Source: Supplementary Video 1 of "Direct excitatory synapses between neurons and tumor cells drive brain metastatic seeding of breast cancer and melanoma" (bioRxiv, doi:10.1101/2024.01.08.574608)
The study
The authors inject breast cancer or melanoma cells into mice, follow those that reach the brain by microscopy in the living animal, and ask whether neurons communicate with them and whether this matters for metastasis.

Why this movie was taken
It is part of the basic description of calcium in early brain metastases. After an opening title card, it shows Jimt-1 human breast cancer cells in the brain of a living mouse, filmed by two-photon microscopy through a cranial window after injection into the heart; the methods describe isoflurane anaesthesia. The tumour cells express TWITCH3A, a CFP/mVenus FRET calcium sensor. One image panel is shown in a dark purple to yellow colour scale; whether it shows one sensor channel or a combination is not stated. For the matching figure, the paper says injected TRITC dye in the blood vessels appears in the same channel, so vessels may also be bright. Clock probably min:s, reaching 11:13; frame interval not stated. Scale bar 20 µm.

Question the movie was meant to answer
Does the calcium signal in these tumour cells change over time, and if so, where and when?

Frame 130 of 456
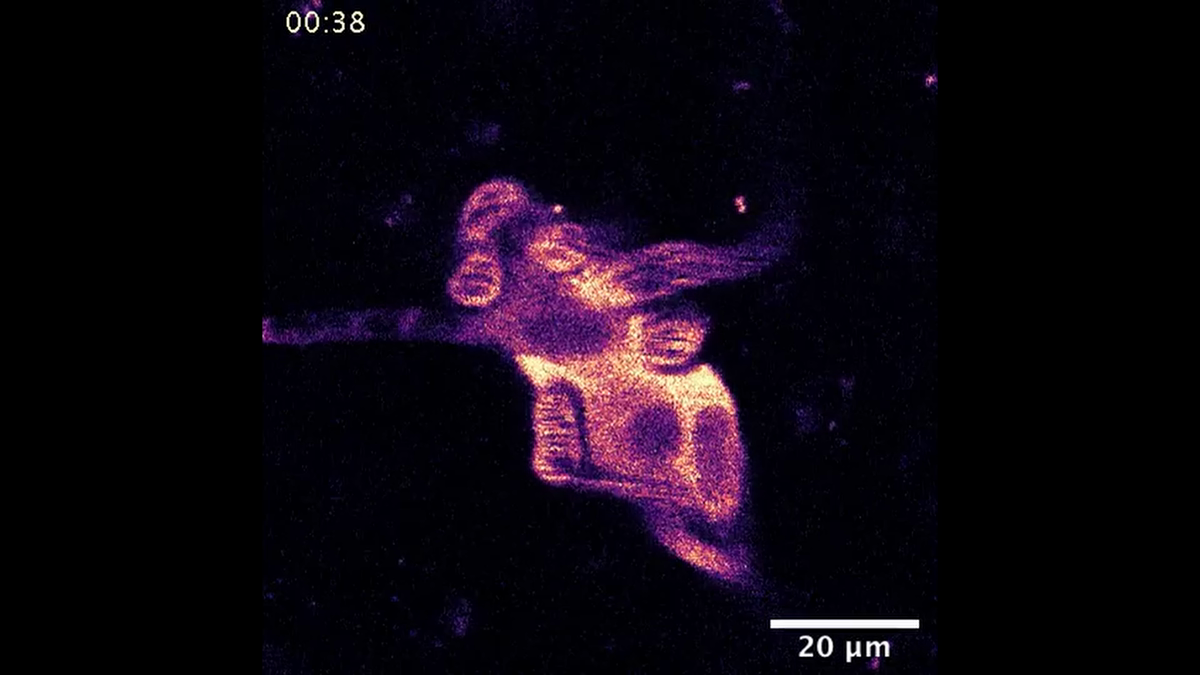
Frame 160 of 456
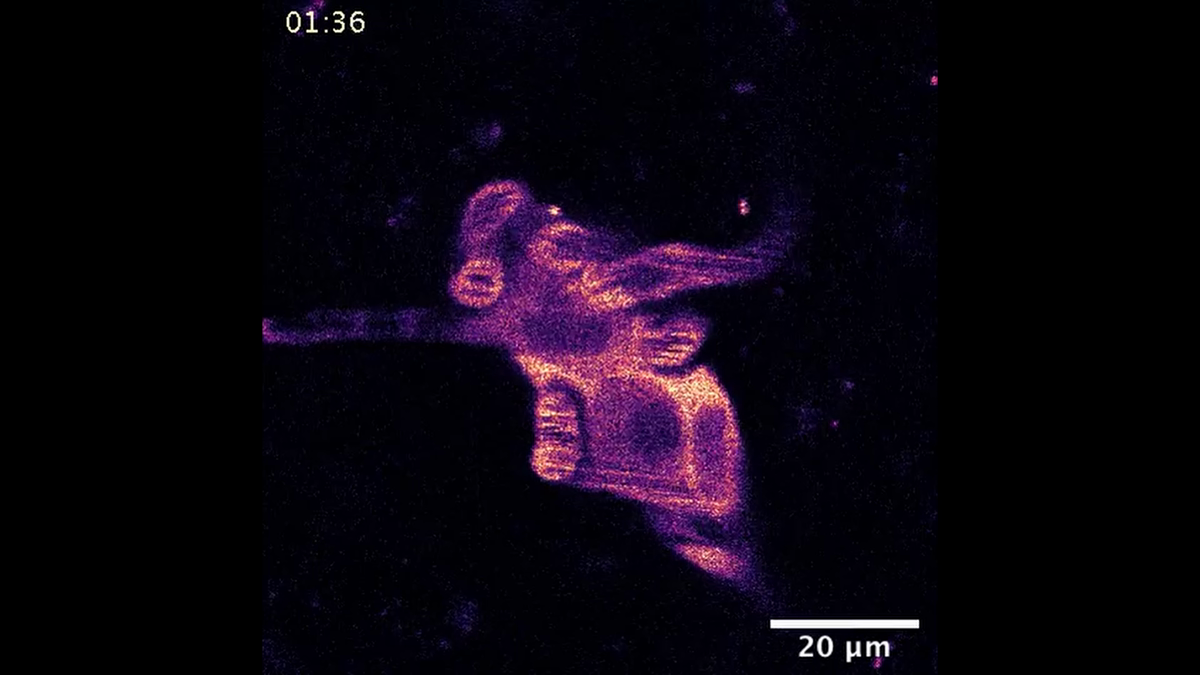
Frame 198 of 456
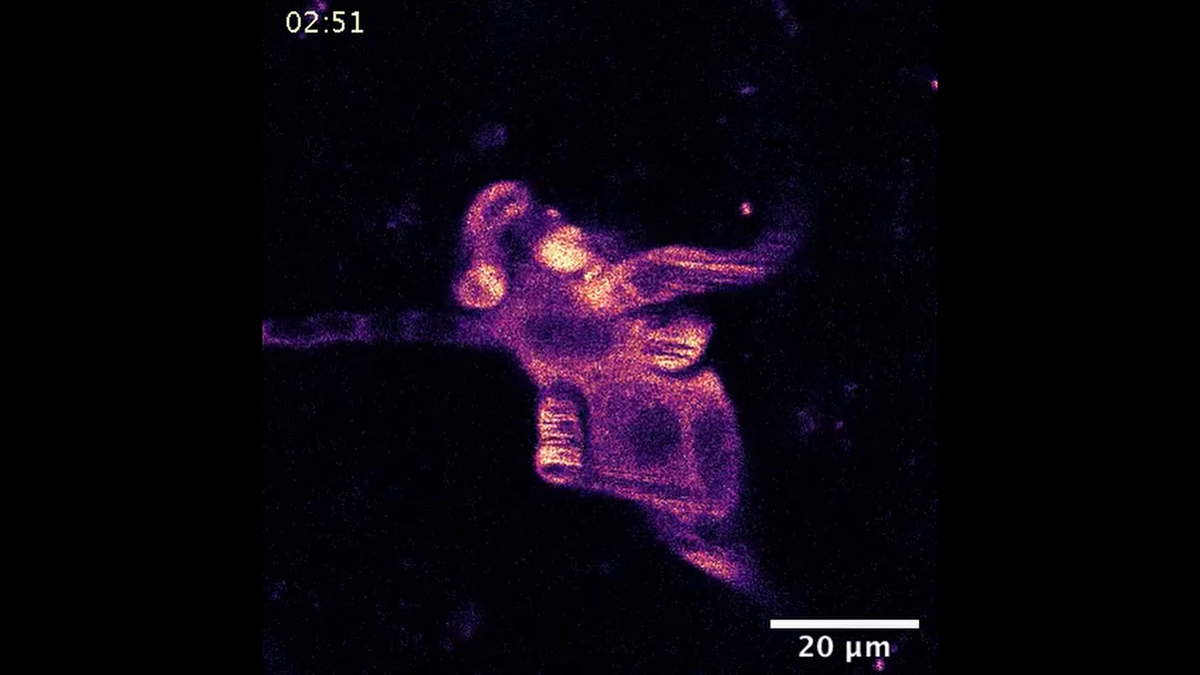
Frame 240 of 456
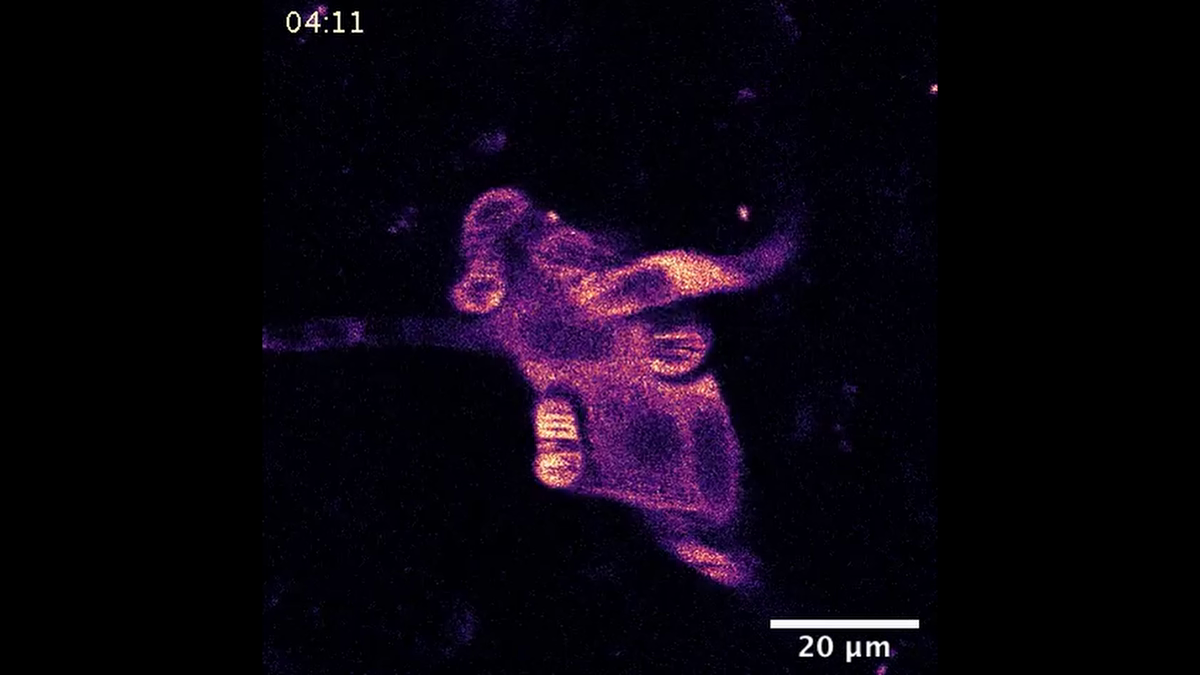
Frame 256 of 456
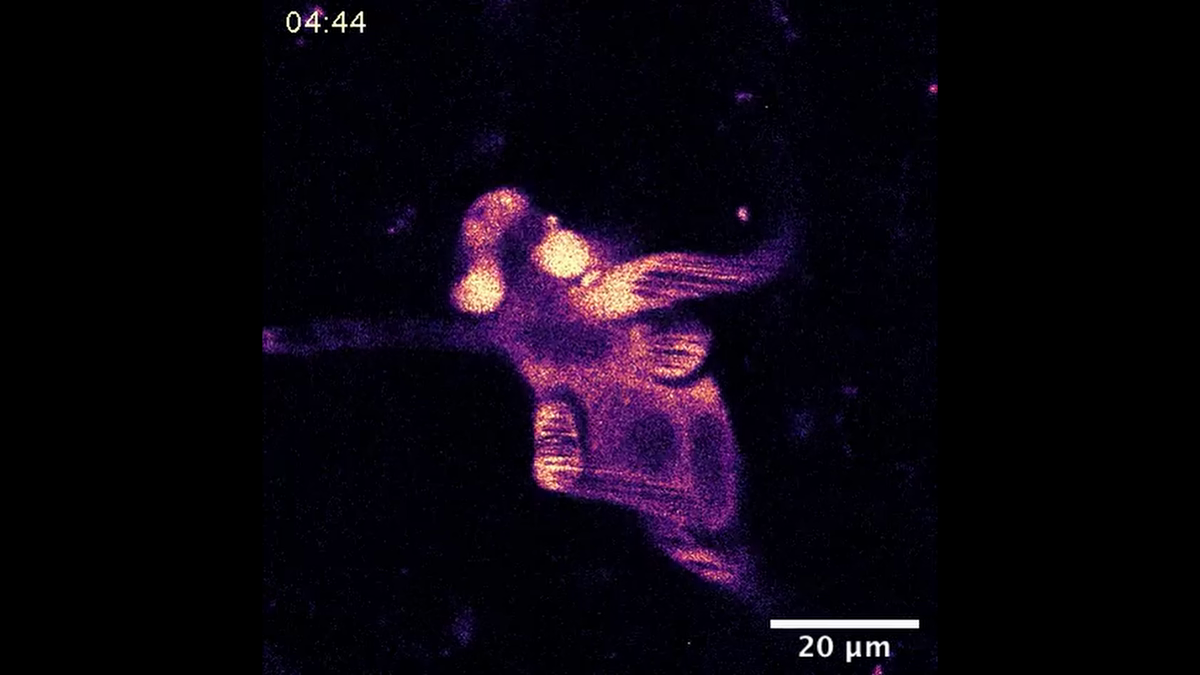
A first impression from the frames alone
The flank cell's quiet gaps keep shortening, while event length does not follow the same trend. From the noted half-fall and onset times, the quiet gap before each new calcium rise is about 250 s (01:52 to 06:00), 60 s (06:31 to 07:31), 25 s (08:00 to about 08:25), 25 s (08:44 to 09:08) and 15 s (09:56 to about 10:11). Durations at half height do not run the same way: about 80, 30, 30, 16 and 47 s, then more than 60 s and unfinished. This looks like a cell becoming progressively easier to trigger rather than one settling into a fixed oscillation. Established knowledge: raised IP3 or faster store refilling shortens the interspike interval. Inference: rising agonist drive, lighter anaesthesia, changed local perfusion or accumulating laser dose could each do this. Six events in one cell are too few to establish a trend.

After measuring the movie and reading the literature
One tumour cell's calcium pauses get shorter
In an 11-minute film of breast cancer cells in a mouse brain, the quiet gaps between one cell's six calcium rises shrink from about four minutes to about ten seconds, but neighbouring cells also go from silent to active, so this does not show that this one cell is becoming easier to trigger.

A clump of breast cancer cells beside brain capillaries shows whole-cell calcium plateaus. The first reader saw that one edge cell, with an elongated nucleus, waits less before each new plateau. That is confirmed for 6 events in 1 cell: gaps of 244, 55, 23, 20 and 11 s, durations 83, 35, 34, 22, 50 and over 65 s. The third and fourth gaps differ by one frame or so, and the last follows an incomplete recovery. The steps are cellular, not focus or display jumps, since the adjacent nucleus stays flat at three of them.

No causal test was possible: one displayed channel, no perturbation, no second Jimt-1 recording. Results on the trend are mixed. Strict ordering of five gaps has p = 1/120 before allowing for choice of the cell, but start-to-start intervals do not fall steadily (327, 90, 57, 42, 61 s) and onset trend tests give p = 0.36 or 0.09.

The reading that this cell is becoming easier to trigger is not supported, because the change is not its own. Three of six events are shared with neighbours; at two of these, other regions rise earlier by one to two frames, while at the first the flank is level with the earliest. Neighbours also go from minutes of silence to shorter gaps: the large cell's nucleus 410, 54, 33 s; the corner 392, 74 s; the wedge 249, 64, 28, 25, 12, 37 s, the last not strictly decreasing and all threshold-dependent. I first thought that shared events interleaved with private ones explained the shortening. A simulation went against that being enough (1.6%), and the wedge responds at the supposedly private events. A cluster-wide shift from silent to active fits best; coupling or common drive is inferred.

Perfusion is one possible cause. Vessel profiles change from about 300 s and a static capillary restarts abruptly at 458 s, before the three shortest gaps. But two extra events precede the restart and the longest complete event occurred during the stall.

The other calcium movies give no clear repeat. In video 2 one of two melanoma cells has two gaps that decrease, with rank correlations zero or negative throughout; video 3 awake sites average -0.05, by rough detection.

The source paper already plots this series as trace 1 of Fig. 1e without discussing it. It draws the flank cell as cell 5, and trace numbers seem to run in reverse, by eye. The nearest opened work, PMC5646906, already treats single-cell calcium spike rates as variable in time. What remains is one in vivo example, of modest interest.

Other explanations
1. Chance clustering of irregular events with no change of state: about 15%. FOR: Laplace p = 0.36/0.09, six events. AGAINST: strict order p = 1/120 and 1.6% under random placement; several neighbours agree, though they are not independent.
2. Intrinsic sensitisation of the flank cell (IP3, store refilling), the first reader's reading: about 12%. FOR: order of gaps; more events than its neighbours; slight pre-event rise before events 3 and 6. AGAINST: neighbours become active in the same period; onset intervals are not monotonic; flank onsets follow others at events 4 and 6.
3. Laser exposure: about 6%. FOR: femtosecond pulses can start oscillations that spread to neighbours (PMC2324058). AGAINST: the longest complete event starts at 32 s; 'laser power was kept as low as possible'; no dose test.
4. Artefact producing the events: under 2%; cell-specific steps exclude global gain or focus. A slow z or tissue change is likely (cell-4 nucleus/cytoplasm ratio 0.56 to 0.41) and may affect small amplitudes.
Possible cause within the best explanation, changed perfusion, about 15%: the left capillary is static until 456 s and restarts at 458 s (frame difference 5.0 to 31.5), and gaps are 244 and 55 s before, 23, 20, 11 s after. AGAINST: events at 359 and 449 s precede the restart; the 83-s event occurs during the stall; other vessels keep streaks; one coincidence.

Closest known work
Source preprint 10.1101/2024.01.08.574608 (passages read; Fig. 1 viewed): same cell and trace; no interval analysis.
PMC5646906 (opened), nearest in print: HEK293T calcium spikes under constant carbachol vary from irregular to nearly regular between cells, and single-cell spike rate is modelled as changing in time. Same: non-stationary single-cell spike timing. Differs: agonist-driven cultured cells. Left as new: only that one cell of an untreated brain micrometastasis shows it, with neighbours becoming active in the same period.
PMC2917103 (opened): calcium oscillations as sequences of random spikes; model and culture.
PMC2324058 (opened): laser-induced oscillations spreading between GH3 cells; different dose and cells.
PMC12513486 (title/opening; synaptic transmission in breast brain metastasis) and PMC12340613 (abstract; capillary stalls cause hypoxia): not opened.
Ten searches, limited to open titles and abstracts, found no report of shortening gaps in brain metastases.

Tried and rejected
Interleaving of three shared with three private events as a sufficient explanation (my first account): weakened, since random placement gives the order in 1.6% of runs and the wedge responds at the 'private' events. 'No baseline drift': withdrawn; events 1 and 6 start from higher baselines (50.8, 47.9). Duplicate frames: none. Global gain or focus steps: rejected. Background rise as dye leak or damage: local to the right side (5.2 to 8.6), three other far regions change by 0.2-0.3. Duration-dependent recovery: no simple rule, the 50-s event precedes the shortest gap. FRET ratio: cannot be made from the one-channel display. Figure traces were read by eye.

